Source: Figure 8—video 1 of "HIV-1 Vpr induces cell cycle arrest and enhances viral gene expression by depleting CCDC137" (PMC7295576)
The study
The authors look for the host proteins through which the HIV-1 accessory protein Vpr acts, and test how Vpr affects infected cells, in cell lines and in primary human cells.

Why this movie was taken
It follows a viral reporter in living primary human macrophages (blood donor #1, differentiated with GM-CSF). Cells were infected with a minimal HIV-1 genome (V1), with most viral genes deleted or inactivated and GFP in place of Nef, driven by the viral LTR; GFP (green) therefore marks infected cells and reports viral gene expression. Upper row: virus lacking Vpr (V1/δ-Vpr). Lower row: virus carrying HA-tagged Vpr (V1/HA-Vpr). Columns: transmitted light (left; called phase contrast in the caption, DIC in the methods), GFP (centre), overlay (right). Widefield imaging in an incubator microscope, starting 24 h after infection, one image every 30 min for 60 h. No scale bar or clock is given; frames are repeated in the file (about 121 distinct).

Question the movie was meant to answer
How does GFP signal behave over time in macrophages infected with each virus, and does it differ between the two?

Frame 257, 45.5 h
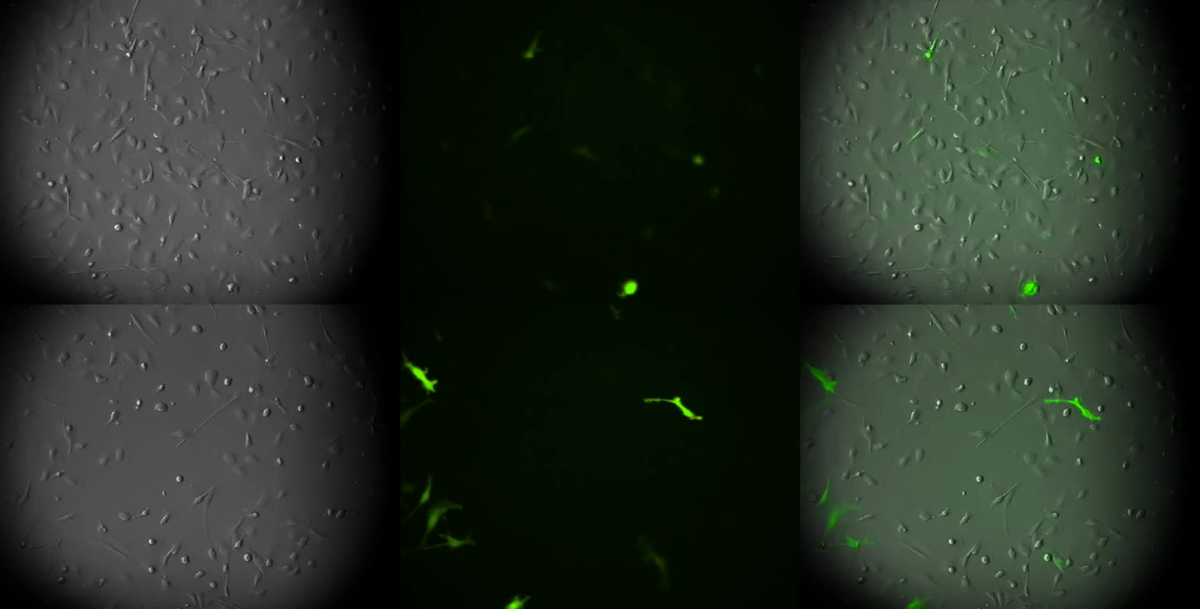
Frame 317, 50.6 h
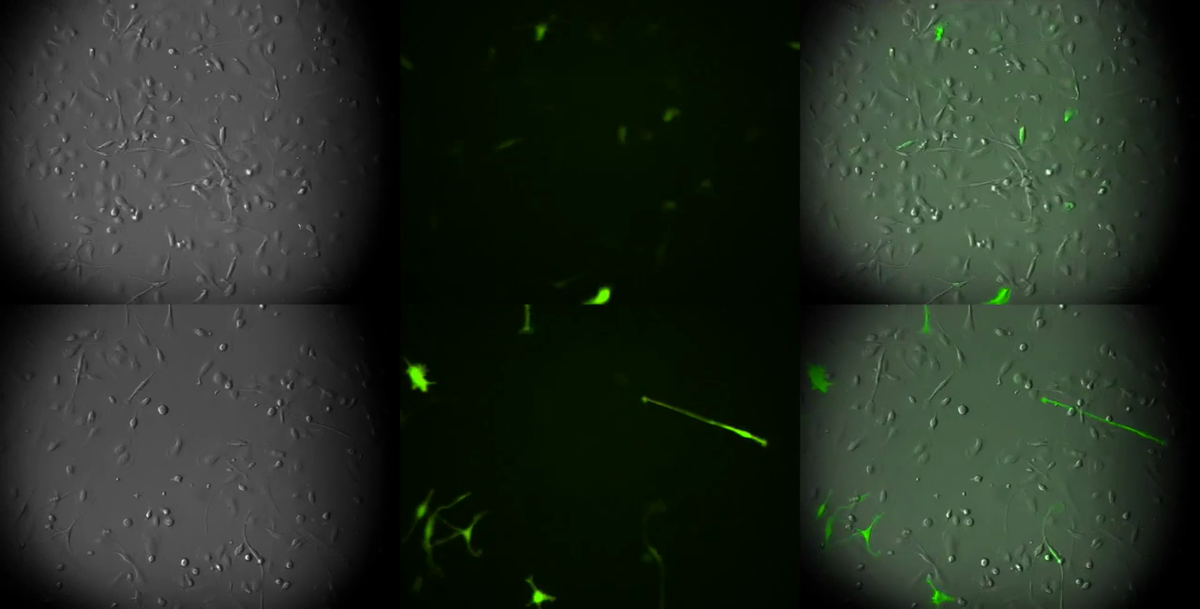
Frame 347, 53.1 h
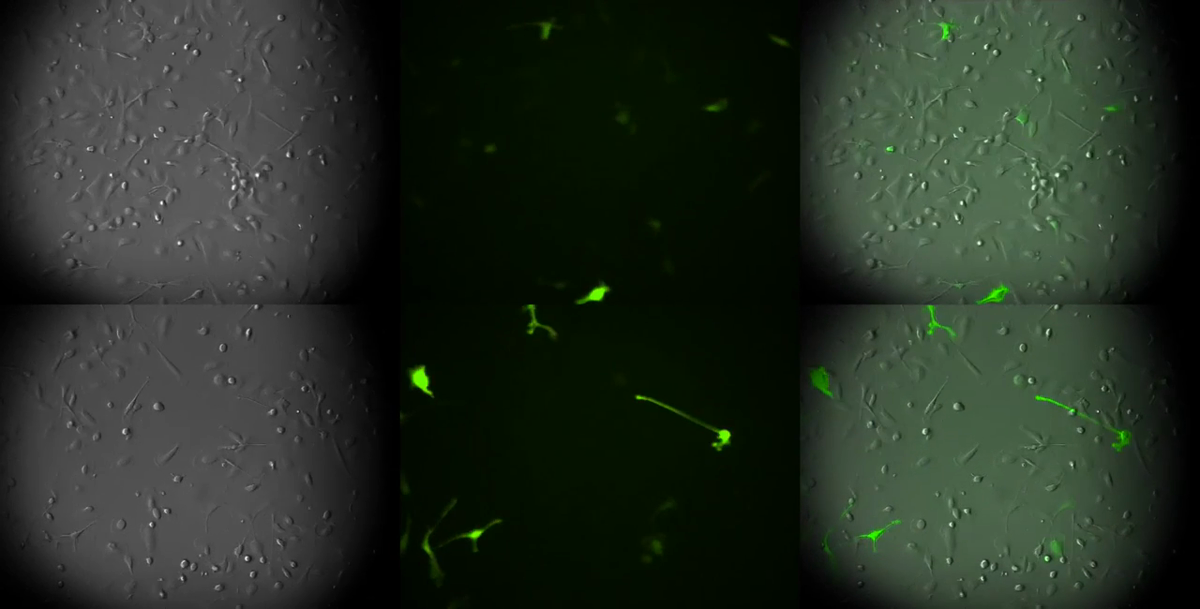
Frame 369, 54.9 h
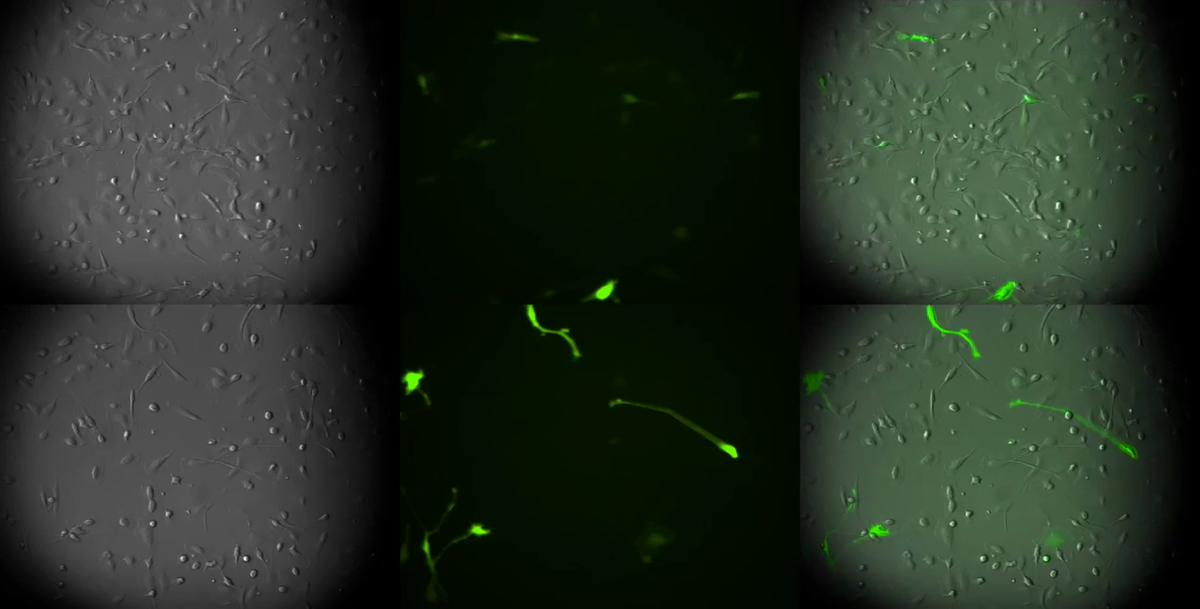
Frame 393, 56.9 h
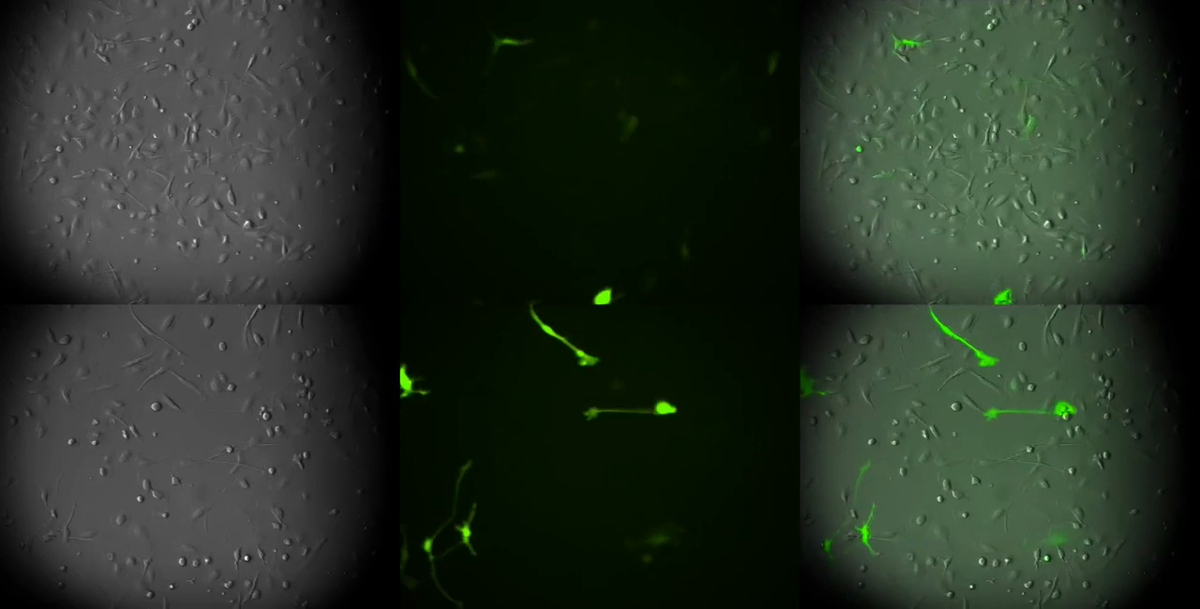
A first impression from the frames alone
Infected macrophages shuttle their body between process tips that often stay put. Seen: the GFP-rich body moves along a thin shaft from one tip to the other within about an hour, several times, while at least one tip often barely moves. At 63.4 h the roaming cell is briefly a dumbbell. This differs from steady front-to-rear crawling. Inference: two adherent ends compete under myosin tension, or the nucleus and cytoplasm are transported along a stable shaft as in nuclear translocation in neurons. GFP fills the cell volume, so the movie cannot tell flowing cytoplasm from a moving nucleus. Tailed cells without Vpr also reverse, so Vpr is not required.

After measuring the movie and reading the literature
Macrophage bodies occasionally slide between nearly still tips
In one blood donor's culture, two long thin macrophages carrying a reporter virus each once slid their bulk along the cell while both ends stayed almost still, which is rarer than the repeated tip-to-tip shuttling first described.

Some macrophages in this culture become very long, with a bulky body on a thin shaft and a small foot at each end. The claim was that the body shuttles from foot to foot within about an hour, several times, while feet often stay put. I find the movement, but only twice in clean form, and I cannot test its cause.

First, what speaks against the claim. In the roaming cell most travel is ordinary: one end holds while the other extends, or body and end retract together. Apparent flips at 59-63 h are two lumps trading rank. During the seven hours when both feet were stillest, the body hardly moved. The rod-shaped cell's quick return came only after one end let go. A no-Vpr cell that I first called equally clean is not: closer views show one end moving 13 px while the body moved 26.

What remains: a screen of elongated cells flagged 10 of 213 frame pairs in the Vpr row and 2 of 29 in the no-Vpr row. Checking by eye leaves two clean events in two Vpr cells: 24 px toward the right foot at 77-78 h with feet nearly still, and about 42 px leftward at 32-34 h. One no-Vpr event is looser, with the body moving about 32 px and one end about 10 px. Drift cannot produce these. So Vpr is probably not required, but the numbers do not settle it. In three other donors' movies, 3 of 32 pairs were flagged and none verified; long cells are scarce there.

In transmitted light a raised lump moves with the GFP at 76-79 h, so bulk moves in that event. In that one cell the foot was then lost and the end pulled in at once, and a bent shaft had become straight when a crossing cell moved off. I favour stick-slip motion with tension between held ends. This is inference: adhesions, myosin and the nucleus are unmarked, so nuclear transport and plain polarity reversal stay open. Uninfected cells were not tracked, so any role of infection is untested.

The source paper uses these videos for GFP level; the figures opened show no motility. Extend-then-slide movement is established in neurons, and competition between two ends is modelled for patterned cancer cells. What is left is a small new example, from two clean events, of a known kind of motion.

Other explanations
1) Nucleus and soma carried along a stable shaft by motors, as in neurons (about 15%). For: a compact lump passes two still tips (frames 637-649). Untested: no nuclear marker in the movie.
2) Plain crawling with polarity reversal and slow tips (about 15% as the whole account). For: most of the roaming cell's path, the no-Vpr events where a tip moved 10-13 px against 26-32 px for the body, and the rod cell's released end. Against: the 2 clean events.
3) Cytoplasm or brightness redistribution (about 5%). For: two lumps at 59-63 h and at 24-29 h; the early-cell event (frames 97-119) could be gradual flow and was not checked in transmitted light. Against: the raised lump moves too at 613-661.
4) Artefact: drift and repeated frames excluded for the clean events; peak switching and merging explain several apparent transits.
5) Viral effect: untested. GFP-negative long cells exist but were not tracked.

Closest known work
Nearest opened: PMC7490296 (passages), review of neuronal migration: leading process extends, then the soma translocates, driven by process tension, reduced adhesion at the soma, actomyosin and dynein. Same: extend, then slide the body. Differs: neurons; directional.
PMC12392504 (opened passages): model of MDA-MB-231 cells hopping between two adhesive squares joined by a bridge, and of bipolar cells in a tug of war on rectangles. Same: two competing ends. Differs: cancer cells, imposed patterns, simulation.
PMC4594015 (opened passages): HIV-1 via Nef lowers macrophage 2D motility and raises elongated 3D migration. Same: infected human macrophages. Differs: Nef is absent here; no body sliding in the passages returned.
PMC11790904 and PMC11062138 (not opened; abstracts): membrane tension and somal translocation; migration on 1D lanes.
Left as new: only the example in unpatterned primary human macrophages, from 2 clean events.

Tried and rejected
Brightest-point tracking alone (flips between lumps). Single-mask tracking of the rod cell (merged with the star-shaped neighbour; redone in a restricted region, a check, tips by eye). No-Vpr mask tips (merge with a neighbour at frame 567 and faint-tail loss after 74 h), which made me withdraw 'equally clean'. Raw screen counts as events: at least 5 of 12 main-movie hits rejected or ambiguous. Nucleus from transmitted light: not resolvable. Searches 30 and 32 returned nothing relevant.

